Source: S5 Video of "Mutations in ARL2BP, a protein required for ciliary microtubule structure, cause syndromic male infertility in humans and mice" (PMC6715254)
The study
The authors examine patients with mutations in ARL2BP and mice lacking the gene (Arl2bp knockout), looking at sperm, brain ventricles, organ position, cultured fibroblasts and airway cilia to learn what the protein does in cilia and flagella.

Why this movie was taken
It is part of a check of motile cilia on multi-ciliated cells, here in the trachea. The trachea was dissected from an Arl2bp knockout mouse and placed live in a glass-bottom dish filled with PBS containing microbeads, which show movement of the fluid. It is one of two knockout movies; a separate movie shows wild-type trachea. The image is a single greyscale panel that looks like transmitted light, with no fluorescent marker described. There are 40 frames of 1024 by 1024 pixels. No clock or scale bar is visible in the frames seen, and the frame interval, magnification and age of the animal are not given.

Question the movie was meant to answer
Do the cilia on knockout trachea move, in what manner, and what do the beads in the surrounding fluid do?

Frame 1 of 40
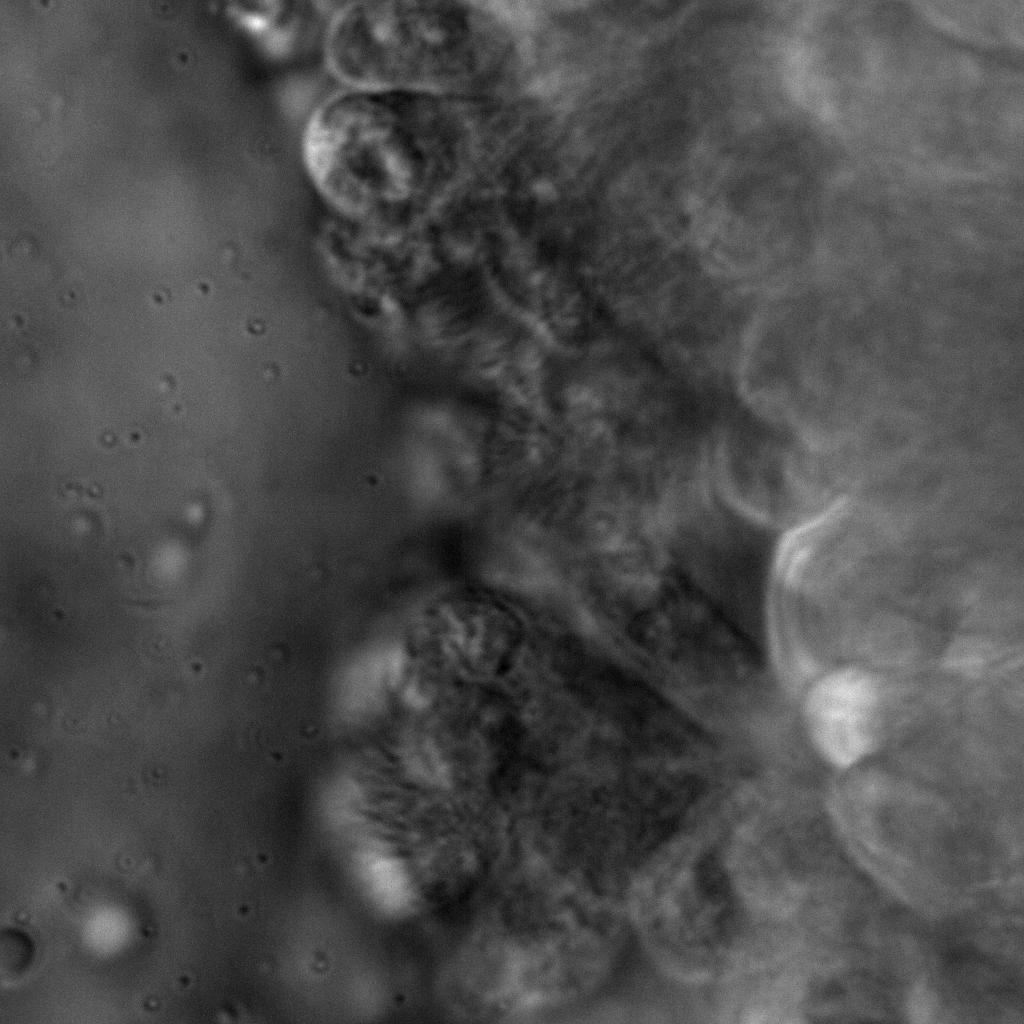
The Arl2bp-knockout trachea lies in bead-laden PBS, its ragged edge bordering the fluid, and this still frame gives the starting arrangement but not yet any motility. In a normal airway, each multiciliated cell carries scores to hundreds of motile cilia on its luminal surface. Each cilium is a 9+2 axoneme whose dynein arms slide the doublet microtubules to produce an effective stroke and a recovery stroke, and basal bodies anchored with a shared polarity let neighbouring cilia push fluid one way. ARL2BP binds the small GTPases ARL2 and ARL3, which in other cells help with microtubule biology and protein delivery to cilia, so its loss could affect how an axoneme is built or driven.

Cells bulging from the lower part of the edge bear fine, roughly parallel hair-like projections toward the fluid, most likely cilia, so the knockout does not appear to have abolished ciliogenesis here. Similar striations lie farther up, while a rounded, smooth-faced cell near the top shows no obvious fringe; it may be non-ciliated or damaged by dissection. The large rounded profiles deeper in are probably underlying tissue, possibly fat cells. Beads are scattered through the fluid; their later paths will test whether any beating moves it, against Brownian motion or drift.

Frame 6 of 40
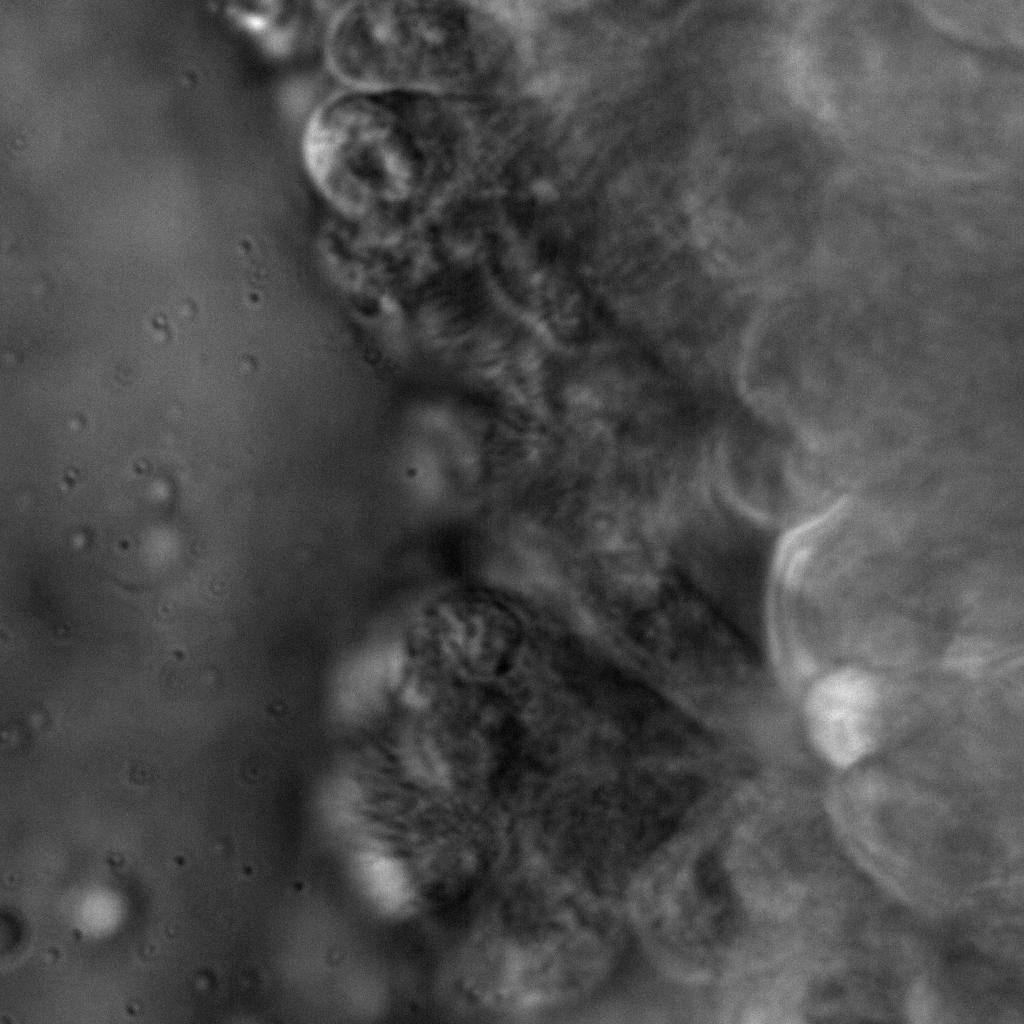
The cilia-like projections on the knockout epithelium are not beating in this interval: the shafts on the lower cell and the striations farther up stay where they were from frame to frame, as still as the cell bodies beneath them. In the wild-type movie the beating fringes look different in every frame, and so do some tufts in the other knockout movie. Sparse sampling can hide a beat's frequency and waveform, but it would catch cilia at changing phases of the stroke, so a fringe that keeps each shaft in place is most simply immotile.

The fluid beside the cells moves only gently, with no fast stream carrying beads away from them. The larger out-of-focus particles creep a short way in nearly the same direction, along the tissue edge toward the smooth rounded cell and slightly away from the tissue. That shared, steady shift suggests slow bulk movement; with the visible cilia still, passive drift in the dish or flow from tissue out of view explains it better than these cells do. Small beads instead take irregular, differing steps and slip in and out of focus, as expected of Brownian motion on top of the drift, and those near the lower ciliated cell are not swept together along its fringe.

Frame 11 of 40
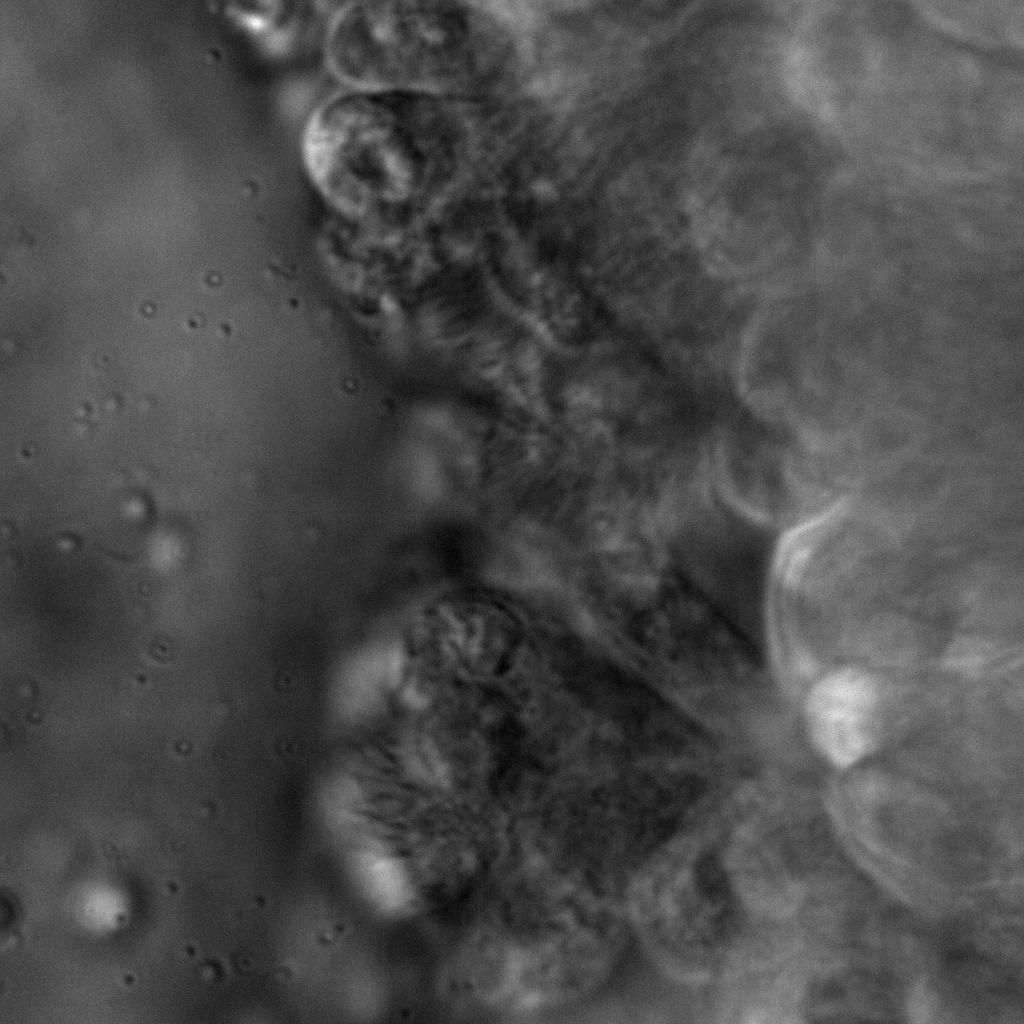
The fluid beside the knockout epithelium still shows no fast stream, but a slow shared drift does continue among the small beads. Each takes short, mixed steps and leaves or enters focus, yet taken together they shift a little toward the smooth rounded cell. The larger particles follow it poorly: the large bright one creeps only slightly that way, the blurred one mostly jitters, and its smaller neighbour wanders away from the tissue and ends somewhat back along it. Diffusion on a weak drift explains this best, with the drift perhaps differing by depth.

The lower cell keeps its outline and position, and the fine streaks of its fringe hold their places too, so its cilia are anchored and present but not stroking. Beating would make each frame catch the shafts in a different posture. With no beat, these cilia cannot be what moves the beads. Poor alignment between cells is not needed to explain the lack of transport; the remaining possibilities are axonemes that are not driven because ARL2BP is missing, or cells that stopped after damage at the dissected edge. The wild-type movie warns about the second, because there one tuft between two vigorously beating stretches is also still.

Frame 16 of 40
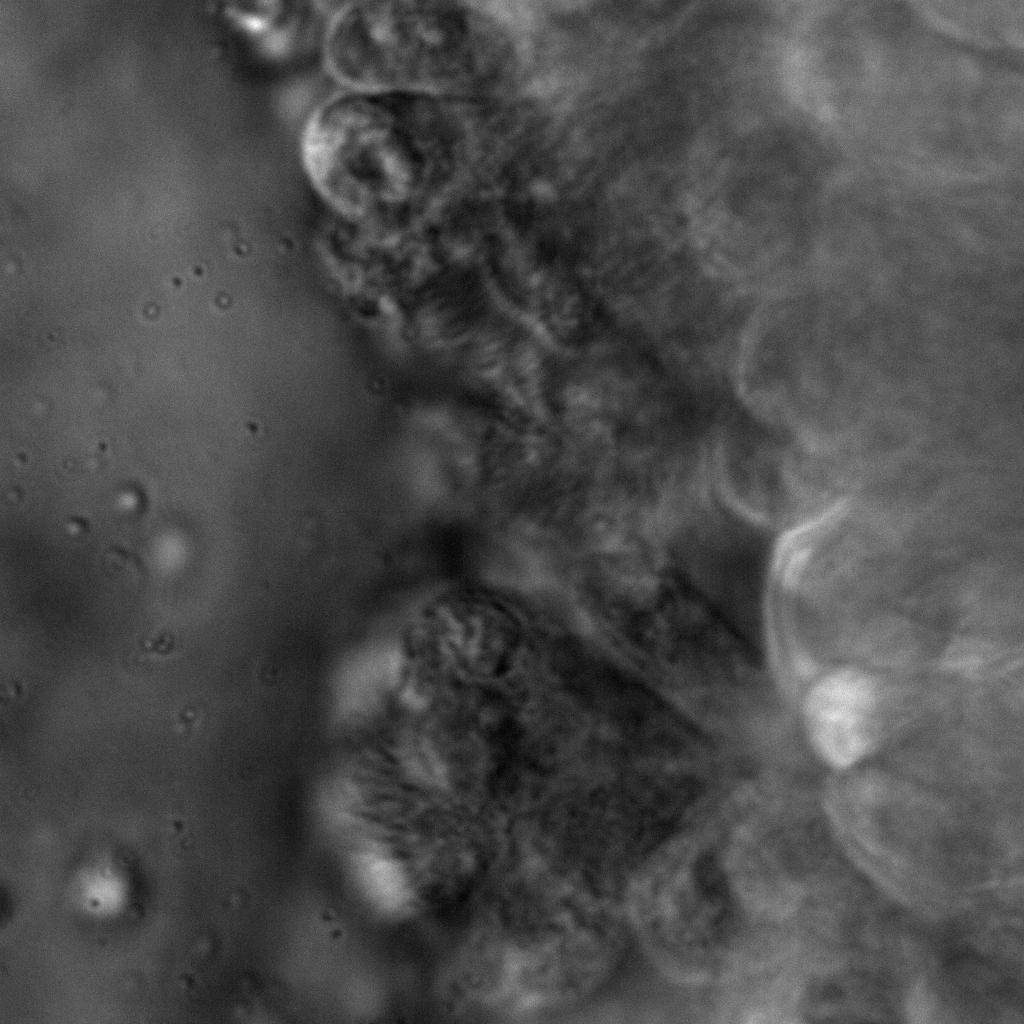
The knockout epithelium still drives no visible stream, although slow transport persists in part of the fluid. The large bright particle opposite the lower ciliated cell creeps in small, mostly same-direction steps along the tissue toward the smooth rounded cell, so slow local flow or drift probably carries it. The blurred particle farther along the tissue only jitters, and the small beads taken together advance very little, so the motion is not shared by the whole bath; it may differ with depth or distance from the cells.

Two small beads out in the fluid, facing the upper part of the lower cell, come together early in this interval and then stay as a close pair. The pair changes its orientation from frame to frame, as Brownian rotation would produce, while it drifts slightly toward the rounded cell. Whether the beads are stuck together or merely neighbours in depth cannot be told yet.

The fringe on the lower cell remains fixed, each streak staying in place while beads wander past, so the cilia there are still not beating and the drift has to come from elsewhere.

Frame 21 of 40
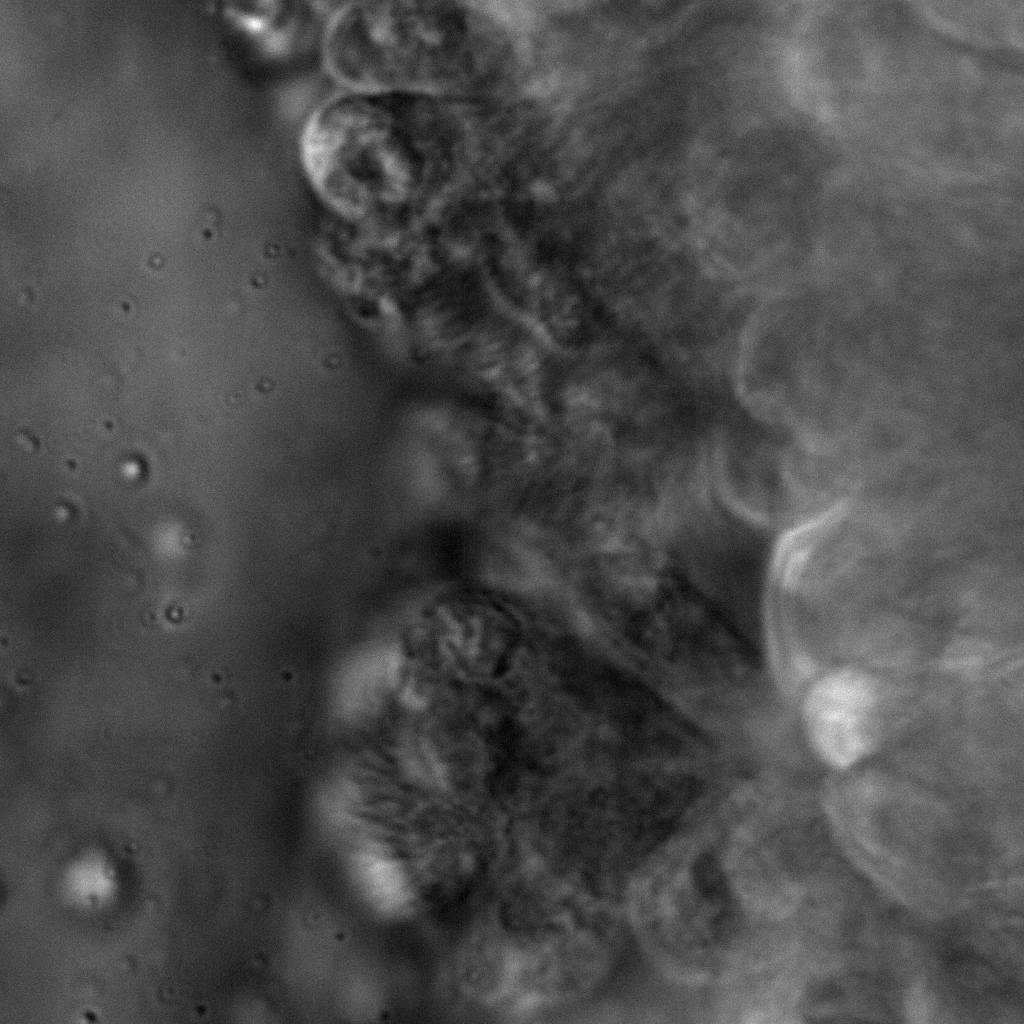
The fluid around the knockout epithelium is again drifting slowly as a body, but this ciliated cell does not appear to be its driver. The large bright particle, the smaller bright one farther along and the bead pair all shift along the tissue toward the smooth rounded cell, even the blurred particle edges that way, and the small beads taken together follow. This weakens my last reading that the transport was confined to part of the fluid. Sideways they diverge, the large particle moving away from the tissue and the pair toward it, as expected of diffusion on slow drift.

The bead closest to the lower cell's fringe barely moves along the edge. Cilia-driven flow is normally strongest near the ciliary tips, and in the wild-type movie beads near the fringe do travel faster than those farther out, so a distant source or passive drift in the dish fits better, unless that bead lies at another depth.

The fringe streaks stay fixed over a stationary cell body. The tissue as a whole settles very slightly, carrying cilia and cell together, which is not a ciliary movement.

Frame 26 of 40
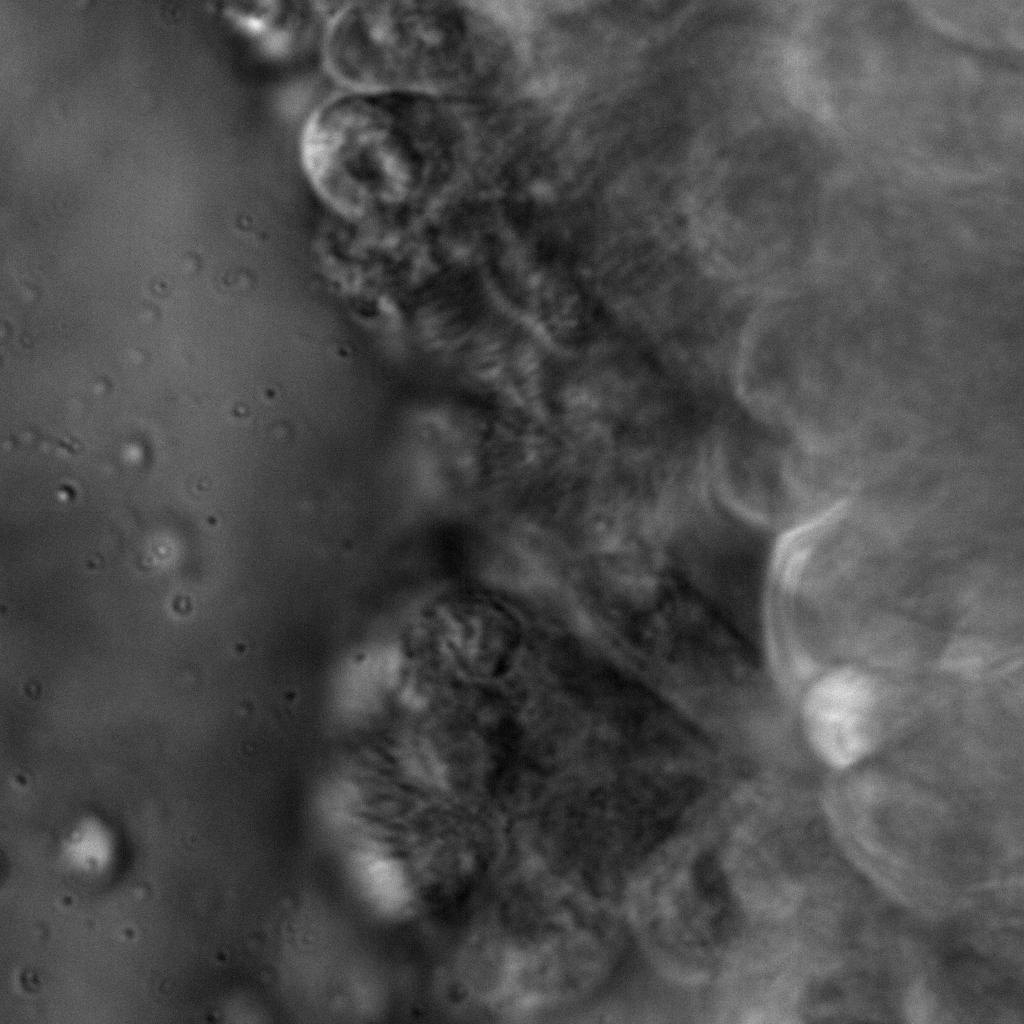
Slow, uneven transport continues beside the knockout epithelium, still with no cilia-like stream. The large bright particle opposite the lower ciliated cell makes its quickest advance so far along the tissue toward the smooth rounded cell, then nearly halts in the last step. The smaller bright one shifts about half as far, while the blurred particle edges slightly backward. My last reading, that the fluid drifts as a body, was therefore too broad: the movement varies with place or depth, as slow convection or weak, distant flow would produce.

Small beads between these particles and the cell come together and separate in irregular steps, as in diffusion. One dark bead, probably the same one throughout, wanders in from the fluid and over the bright, blurred upper lobe of the fringe, where it is neither flicked away nor carried along. It may lie above or below the cilia, but an actively beating tuft would be expected to disturb a bead so close.

The lower cell's shafts remain in place, so the cilia there are present but not beating, and this bead's wandering is what diffusion beside a passive surface would look like.

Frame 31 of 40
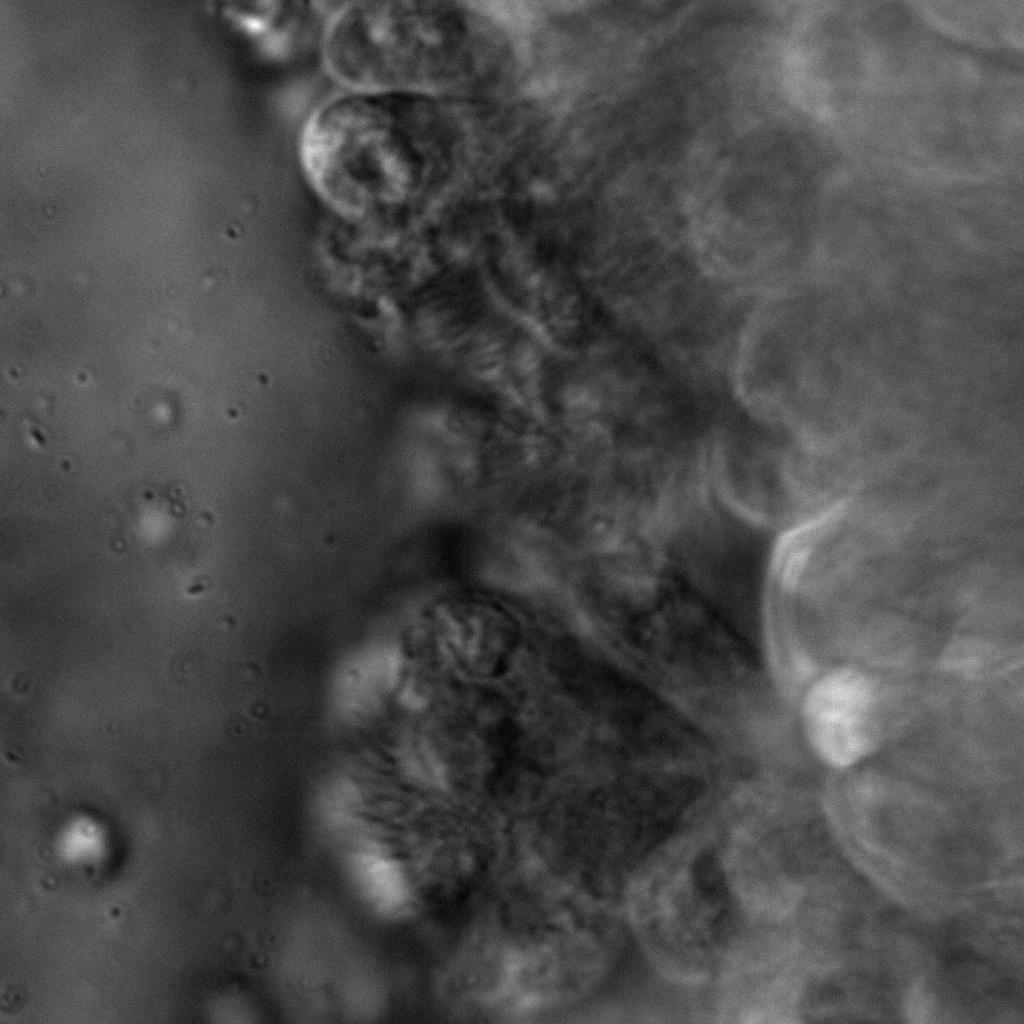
The fluid still drifts slowly beside the knockout epithelium, in the same direction as before, but the particles have exchanged roles. The large bright particle opposite the lower ciliated cell now nearly stalls until a small last step. Farther along, the smaller bright particle, the blurred one and the tight bead pair all shift toward the smooth rounded cell. Their sideways paths still diverge. The unevenness therefore changes with time as well as place; unsteady dish drift plus diffusion fits better than a steady ciliary current.

The bead pair turns as it travels, as Brownian rotation would produce. Loose beads facing the lower cell wander with little net progress. A bead, probably the one that wandered in earlier, fades and reappears over the upper lobe of the fringe almost where it was, so nothing there is pushing it along the edge.

The fringe keeps its orientation and each shaft its place, so the cilia show no stroke to go with the missing transport. Beads passing in front of the fringe or out of focus over it make it flicker faintly, which could be mistaken for bending.

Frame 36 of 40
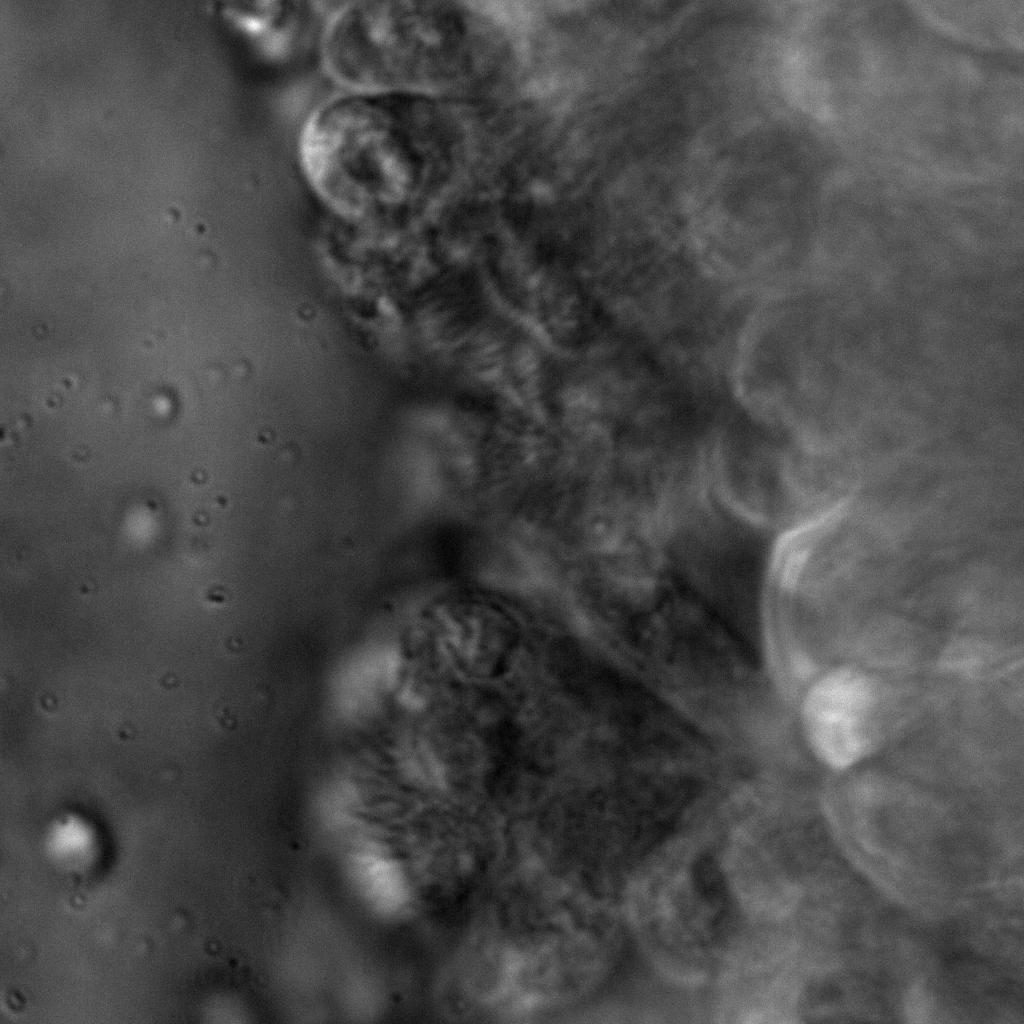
The along-tissue drift beside the knockout epithelium has almost stopped, leaving mainly diffusion. The large bright particle and the blurred one now shift away from the tissue, with almost no progress along it. The smaller bright particle goes out and returns, ending slightly nearer the smooth rounded cell. The bead pair instead moves toward the tissue and slightly backward, its beads overlapping and separating again as if tumbling, and the small beads taken together make no progress toward the rounded cell. The slow drift is therefore intermittent, which a tissue with steadily beating cilia would not produce.

A dark bead offers a closer test: it approaches the lower cell's fringe, then steps back slightly, without being carried along the edge. If it lies at the depth of the ciliary tips, these cilia are producing little net push there. The fringe agrees, since its shafts do not bend between frames. The only displacement is a very small creep of the whole tissue, which moves cilia, cell bodies and deeper tissue together. Weak or uncoordinated beating would still have moved shafts relative to the cell, so it is not supported here.

